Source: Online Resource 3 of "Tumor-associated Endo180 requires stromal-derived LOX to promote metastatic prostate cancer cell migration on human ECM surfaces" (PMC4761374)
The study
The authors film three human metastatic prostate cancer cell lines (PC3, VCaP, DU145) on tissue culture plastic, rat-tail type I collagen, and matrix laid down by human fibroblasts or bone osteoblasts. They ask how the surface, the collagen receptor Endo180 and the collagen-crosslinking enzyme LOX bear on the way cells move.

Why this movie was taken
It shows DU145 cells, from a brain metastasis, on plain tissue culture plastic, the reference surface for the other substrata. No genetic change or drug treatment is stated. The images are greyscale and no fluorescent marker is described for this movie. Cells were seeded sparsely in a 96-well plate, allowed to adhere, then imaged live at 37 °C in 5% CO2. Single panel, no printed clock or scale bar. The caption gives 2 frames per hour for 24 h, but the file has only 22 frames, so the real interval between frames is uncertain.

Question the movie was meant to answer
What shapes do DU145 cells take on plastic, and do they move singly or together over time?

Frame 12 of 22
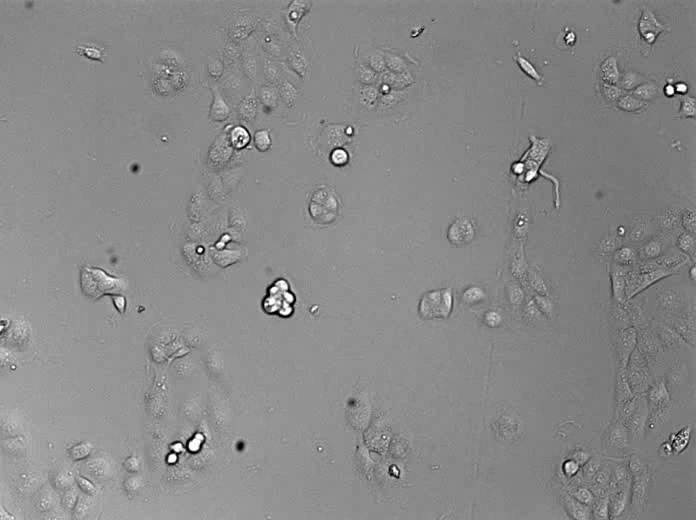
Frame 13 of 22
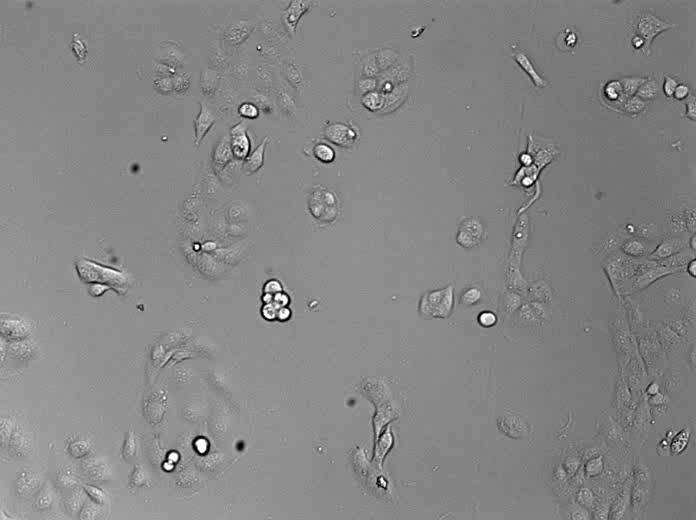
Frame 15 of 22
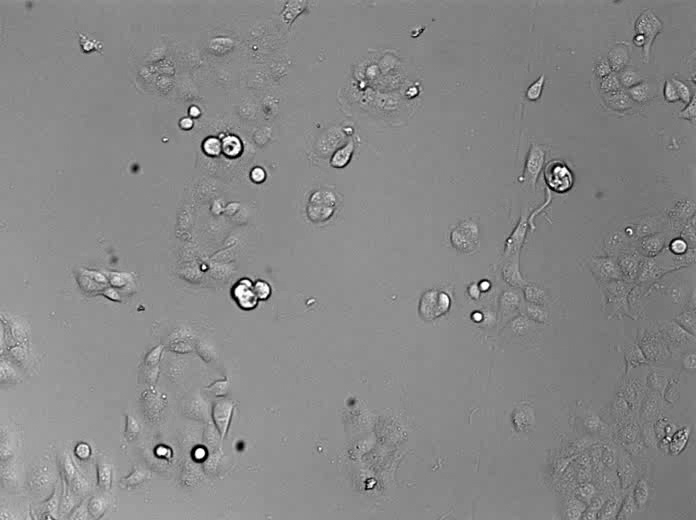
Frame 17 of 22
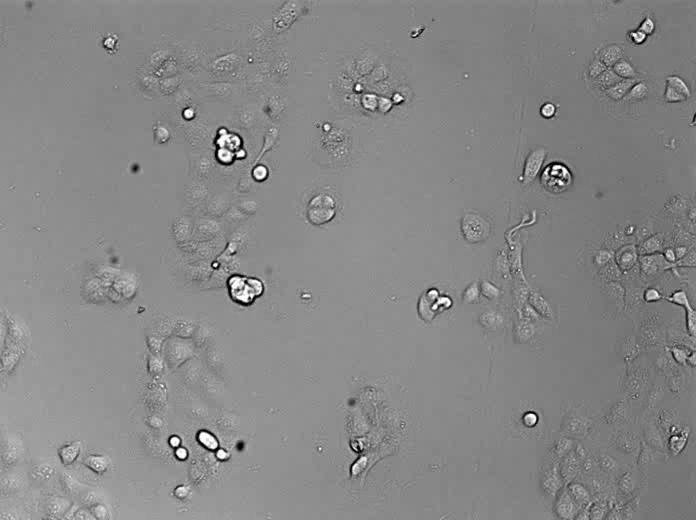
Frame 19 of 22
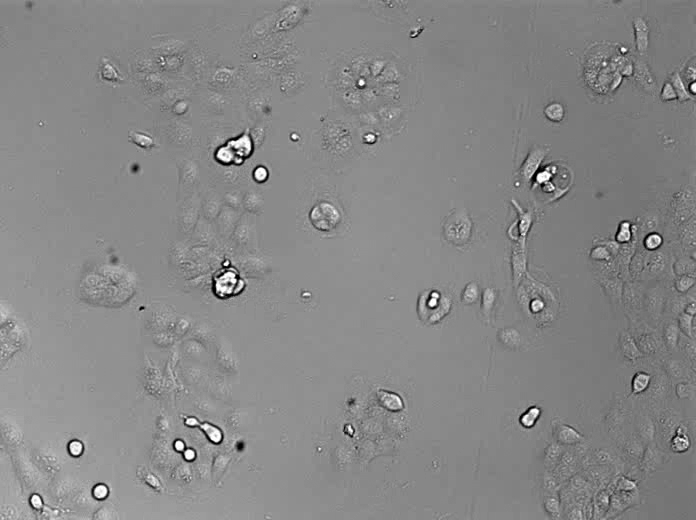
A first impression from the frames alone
The rounded cluster and the island tip approach each other and meet beside a refractile bead, which suggests a pull rather than drift. The frames show the cluster staying near one place through about frame 11. It then steps toward the island in nearly every frame from 12 to 18-19 and stays there. Over frames 16-18 the small bright bead at the island's lower tip, and the cells around it, shift toward the cluster, so the gap seems to close from both sides. Random drift would not predict a steady approach, a reciprocal shift and lasting attachment. Inference: a thin tether or fine protrusions, invisible at this resolution, may let a cohesive island reel in poorly attached cells by actomyosin pull. After docking, island cells next to it lengthen to either side of the cluster. That would be a way for groups to grow without the captured cells crawling. A gentle slope or convection plus chance adhesion remains possible.

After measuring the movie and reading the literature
Loose cell clump moves to cell island, joins
In one event, a clump of rounded prostate cancer cells stopped jittering in place, moved steadily about 77 pixels to a flat island of cells and stayed with it, but whether it crawled there or was pulled cannot be told.

The tests a pull needs, a visible link and a response to cutting or blocking force, either came out negative at limited sensitivity or cannot be run. What is seen is a single approach and attachment: one of six tracked clusters in this movie, and no repeat in four others opened.

A rounded clump of DU145 cells jitters in place in frames 1-10, then moves 77 px to an island by frame 19. Its steps do not get much larger, but stop reversing and become persistent. Movement towards the island is more than a random-direction walk readily gives: 0.24% of runs over all windows, about 1.4% after allowing for six clusters. This went against my first reading, that wandering was enough. Image drift and a shared flow are unlikely, because flat colonies keep their places and other bodies do not share the motion.

The two-sided closing is also partly real. Between frames 10 and 16 the cluster supplies about 45 px and the bead about 18 px of the closure; in frames 13-17 the shares are 33 and 26 px. The bead is an imperfect marker: the island picked it up from the plastic in frames 4-7 and carried it about. The island edge advances too.

About 41 px of the approach comes by frame 14, before clear contact. No strand is seen in the gap. The same detector finds a strand elsewhere in this movie and in the collagen movie. Artificial strands in the gap show that faint links, below roughly 5-8 grey levels, could be missed, so an invisible tether stays possible. After docking, island cells lengthen beside the cluster, and it moves back to the right in frames 19-22, so it is not simply held in place.

The paper scores DU145 on plastic as about 90% grouped and reports average speed and adhesion, but I found no account of this docking. The nearest paper opened describes contracting cell cables that pull tumour aggregates together in 3D Matrigel. Another finds directional coalescence in 3D but lists DU145 as non-aggregating. Only one persistent approach on plastic is left as possibly new.

I favour persistent movement by the cluster followed by adhesion, about 50%. A hidden tether and an attracting cue are each about 15%, chance about 12%. The cause is untested.

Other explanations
1. Pull before contact through a tether too thin to see (about 15%). For: direction, persistence, two-sided closing. Against: baseline ridge in the gap at frames 11-13 is 0.10-0.43; a strand in this same movie at frame 22 gives 0.9-4.3 and strands in the collagen movie 1.6-6.6. Injected strands are clear only at about 5-8 grey levels or more (2-3 at frame 12), so thinner ones, or ones erased by compression, are not excluded.
2. Attraction by a secreted or mechanical cue (about 15%). For: direction. Against: no second event, no gradient known.
3. Chance wandering then adhesion (about 12%). Against: 1.4% after correction; the random-direction model is simple, so this is not zero.
4. Drift, tilt or local flow (about 5%). Against: a check, 26 controls; a purely local flow is not fully excluded.
5. Other (about 3%).
Towing or contraction after contact can add to any of these: in frames 14-17 bead and cluster contribute about equally (21 and 18 px).

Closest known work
PMC4366230 (passages opened): nearest. Tumorigenic aggregates in 3D Matrigel form cell cables that contract and pull the smaller aggregate to the larger. Same: small group joins larger. Differs: 3D, long times, visible cables. PMC10483614 (passages opened): directional coalescence of clusters in 3D by protrusions and myosin II, reported as not due to random motion; DU145 is listed as non-aggregating. Differs: 3D gel. PMC5338862 (opening only): melanoma coalescence in 3D. PMC8074759 and PMC9084912 (openings only): protrusions in suspended A549 clustering; pseudopod interactions in 2D breast cancer cells. Left as possibly new: only that one DU145 cluster on plastic made a persistent approach to an island.

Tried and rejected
My first reading, that ordinary wandering fits as well, was dropped after the direction test. My first claim that nearly half the approach came after near-contact was also corrected by a check. Global registration was dominated by static or noisy texture. Fragment-corrected tracks are disregarded because fixed colonies did not share the fragment's moves. Speck matching failed. Gap values at the halo floor and the frame 14 ridge value (cluster edge included) are not used. Osteoblast ECM gave no tracks. A rounded cell moving 78 px in the collagen movie rides on a sheet, so it is not a repeat. A pull cannot be tested here: it needs 1-2 minute imaging with a membrane label, strand cutting or blebbistatin.

